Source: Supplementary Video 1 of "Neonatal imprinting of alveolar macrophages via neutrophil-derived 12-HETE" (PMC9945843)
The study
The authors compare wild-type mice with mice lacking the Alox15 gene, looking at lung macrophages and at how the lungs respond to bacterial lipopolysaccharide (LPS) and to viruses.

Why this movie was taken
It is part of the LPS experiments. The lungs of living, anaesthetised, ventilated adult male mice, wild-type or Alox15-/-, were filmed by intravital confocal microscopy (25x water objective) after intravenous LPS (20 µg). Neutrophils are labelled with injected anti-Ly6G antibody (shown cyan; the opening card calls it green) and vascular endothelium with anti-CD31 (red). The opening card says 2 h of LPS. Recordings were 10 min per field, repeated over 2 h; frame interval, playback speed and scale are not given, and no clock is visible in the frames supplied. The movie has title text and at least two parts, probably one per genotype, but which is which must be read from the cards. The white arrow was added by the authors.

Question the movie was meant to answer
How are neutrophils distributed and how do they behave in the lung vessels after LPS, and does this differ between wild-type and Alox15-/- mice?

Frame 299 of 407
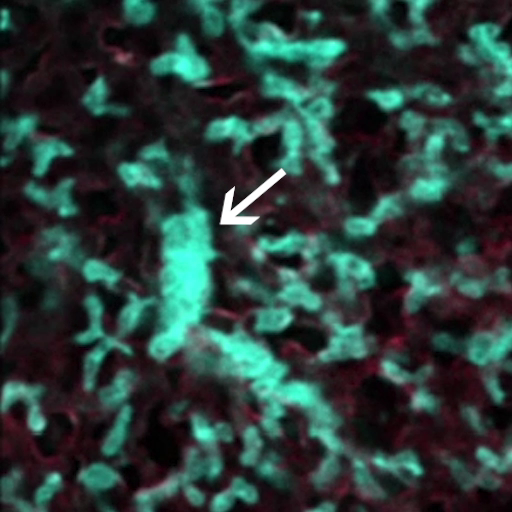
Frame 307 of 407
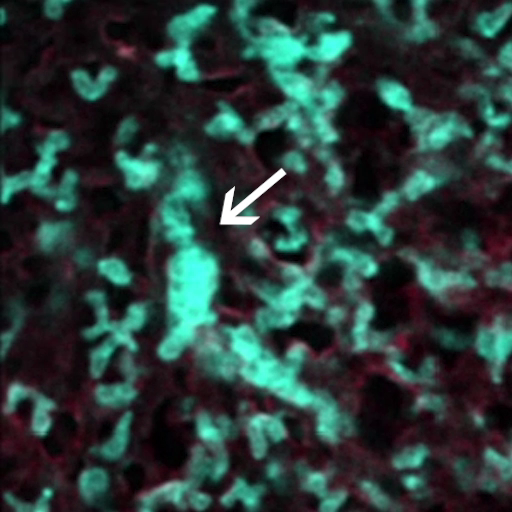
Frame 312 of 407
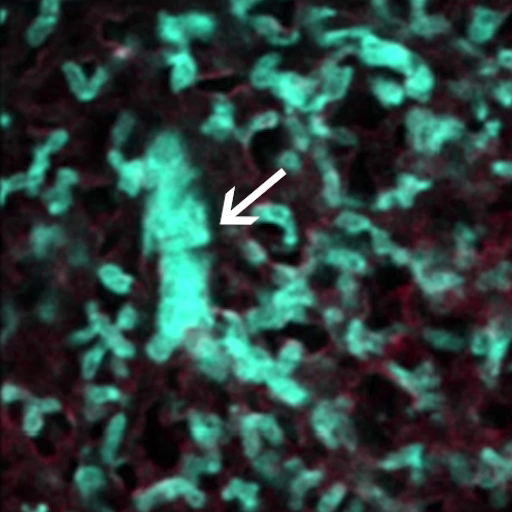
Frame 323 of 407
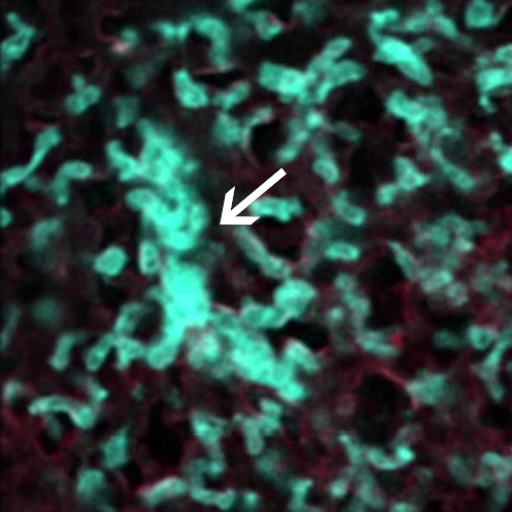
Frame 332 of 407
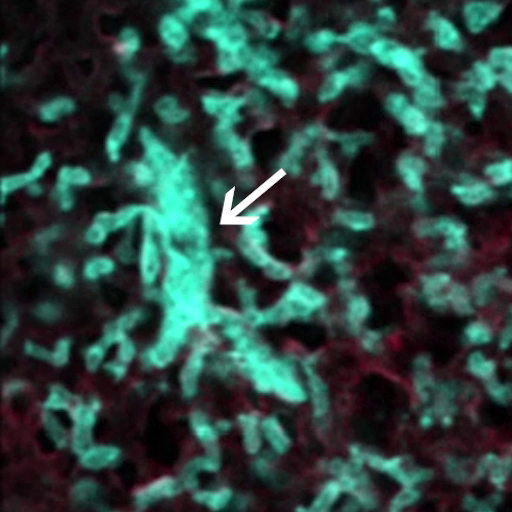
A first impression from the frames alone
The aggregate erodes slowly but refills in single imaging steps. Seen: the upper column thins over many frames to a winding strand (307), then is a broad column by 312, filled within one ten-second step. It loosens again (323-325) and is bridged by 332. Established: crawling neutrophils cannot cover several cell widths in ten seconds. Inference: blood flow delivers or sweeps back batches that lodge against residents, while loss proceeds cell by cell. That asymmetry (fast filling, slow leakage) resembles an intermittently fed queue, not a static clot or a chemotactic swarm. The magnified part replays the same recording, so this is two refills, not four.

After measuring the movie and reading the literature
Lung neutrophil cluster refills in one jump
In one mouse lung vessel packed with neutrophils after bacterial toxin, the upper half thinned over about six and a half minutes and then appeared full within a single ten-second frame, once in 119 steps, probably because blood flow brought or pushed cells in, although flow itself was not imaged.

The arrowed structure in the Alox15-/- lung is a neutrophil-packed vessel that tapers into a side branch. What caused its sudden refill cannot be proved here: there is one focal plane and no label for flow.

What is seen is clear. Over about six and a half minutes the upper half thins from 0.52 to 0.21 of its area. In the next ten-second frame it is full from side to side (0.61), and it stays so for minutes. This happened once in 119 steps. It is about nineteen times the step noise and survives every threshold. The clock is continuous, the surrounding tissue changes no more than usual, and the plug below keeps its width and area. A straight seam marks where new mass meets old plug.

The rest of the first reader's account is weaker. The second refill is a third as large, followed by 30-40 s of seam closure. The slow loss is jittery, includes downward packing, and nearly vanishes after the second refill. One cycle and one top-up are not a queue.

I favour flow-borne arrival, at about 70%. Some 50 um filled in ten seconds is far beyond crawling, and neither plug nor branch lost cells. In the same step, neutrophils in a separate vessel at upper right also moved, that region's largest gain. But this held for one refill of two.

Several measurements go against a wide reading. The upper column was already 44% hazy before the jump, and its texture did not sharpen, so cells just outside the plane may have been pushed into view. Neighbours stayed equally sharp, which excludes a field-wide focus change but not a vessel-local one; I give that rival 25%. Away from this column, sudden gains barely outnumber sudden losses (8 and 5), and in wild type, away from one vessel, losses lead (7 to 4). Fast filling with slow loss is therefore not a rule of these lungs.

One wild-type vessel shows a smaller pattern of jump, plateau, decline and second jump. I chose it after the fact, and over half its first jump vanished in the next frame. It suggests only that sudden filling need not require loss of Alox15.

The paper measures clusters as static areas and credits neutrophil-neutrophil interactions (Fig. 4g,h). Cluster growth by arrest of circulating neutrophils is known in lung (PMC8089477); crawling assembly has also been filmed (PMC10906226). What remains new is the one-step, vessel-wide fill after minutes of thinning, in one vessel. It is a new case of a known kind and a caution about snapshot sizes. Z-stacks with labelled plasma at video rate would decide it.

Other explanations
(1) Cells already just out of plane came into view by a local shift of the vessel, with no net arrival (about 25%, raised after). For: haze turns to bright signal at the jump, and the vessel dips out of focus at its top. Against: sharpness of neighbours is unchanged (right 0.156 to 0.154, left 0.058 to 0.063) and the field shift is 2.4 px, smaller than shifts in other steps without a fill. This excludes a field-wide focus change but not a vessel-local one.
(2) Reflux from plug or branch (under 5%): neither lost area.
(3) Chemotactic swarming (under 3% for the jump): more than tenfold too fast.
(4) Splice, threshold, saturation or display artefact (under 2%): continuous clock, all thresholds, 1.3% of pixels saturated. The column's red rise (39 to 55) is probably cyan display mixing, not endothelium.
(5) Widening of the vessel alone (under 5%): lower plug width unchanged; upper wall not measurable.
(6) A jugular top-up injection (allowed by the methods) or deep breath as driver of a flow change: possible, untestable.

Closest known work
PMC8089477 (opened) is the nearest paper opened: lung intravital imaging after i.v. heat-killed E. coli. Same: clusters in lung microvessels 'enlarge as circulating neutrophils carrying E. coli stop within the microvasculature'. Differs: the passages read describe arrest and migration to particles, with no vessel-wide fill in one step and no thin-and-refill cycle. That kinetics, in one vessel, is what is left as new.
PMC10906226 (opened): neutrophil-platelet aggregates occlude lung microvessels in smoke + flu mice; they grow in situ by crawling cells over about 10 min, with flow loss shown by dye. Different delivery.
PMC4221155 (opened): leukocyte-platelet aggregates and occlusions in LPS mice; lung only ex vivo.
Bennewitz 2017 (arteriolar neutrophil-platelet microemboli in sickle lung): NOT opened, seen only as a cited title; two searches did not return it. It may be a closer precedent for embolic delivery.

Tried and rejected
Splice or dropped frames; field-wide focus change and drift; threshold and saturation dependence; lower-vessel widening; reflux from the branch; field-wide jolt (bottom rank 71 of 119). Rejected claims: second refill as an equal single-step event; shared motion at upper right in both refills (frame 328 rank 76); fast-gain/slow-loss as a general feature of the field. Not settled: vessel-local movement into the plane (haze test against my reading). First scale match failed (0.32); the wider one is weak (0.57).

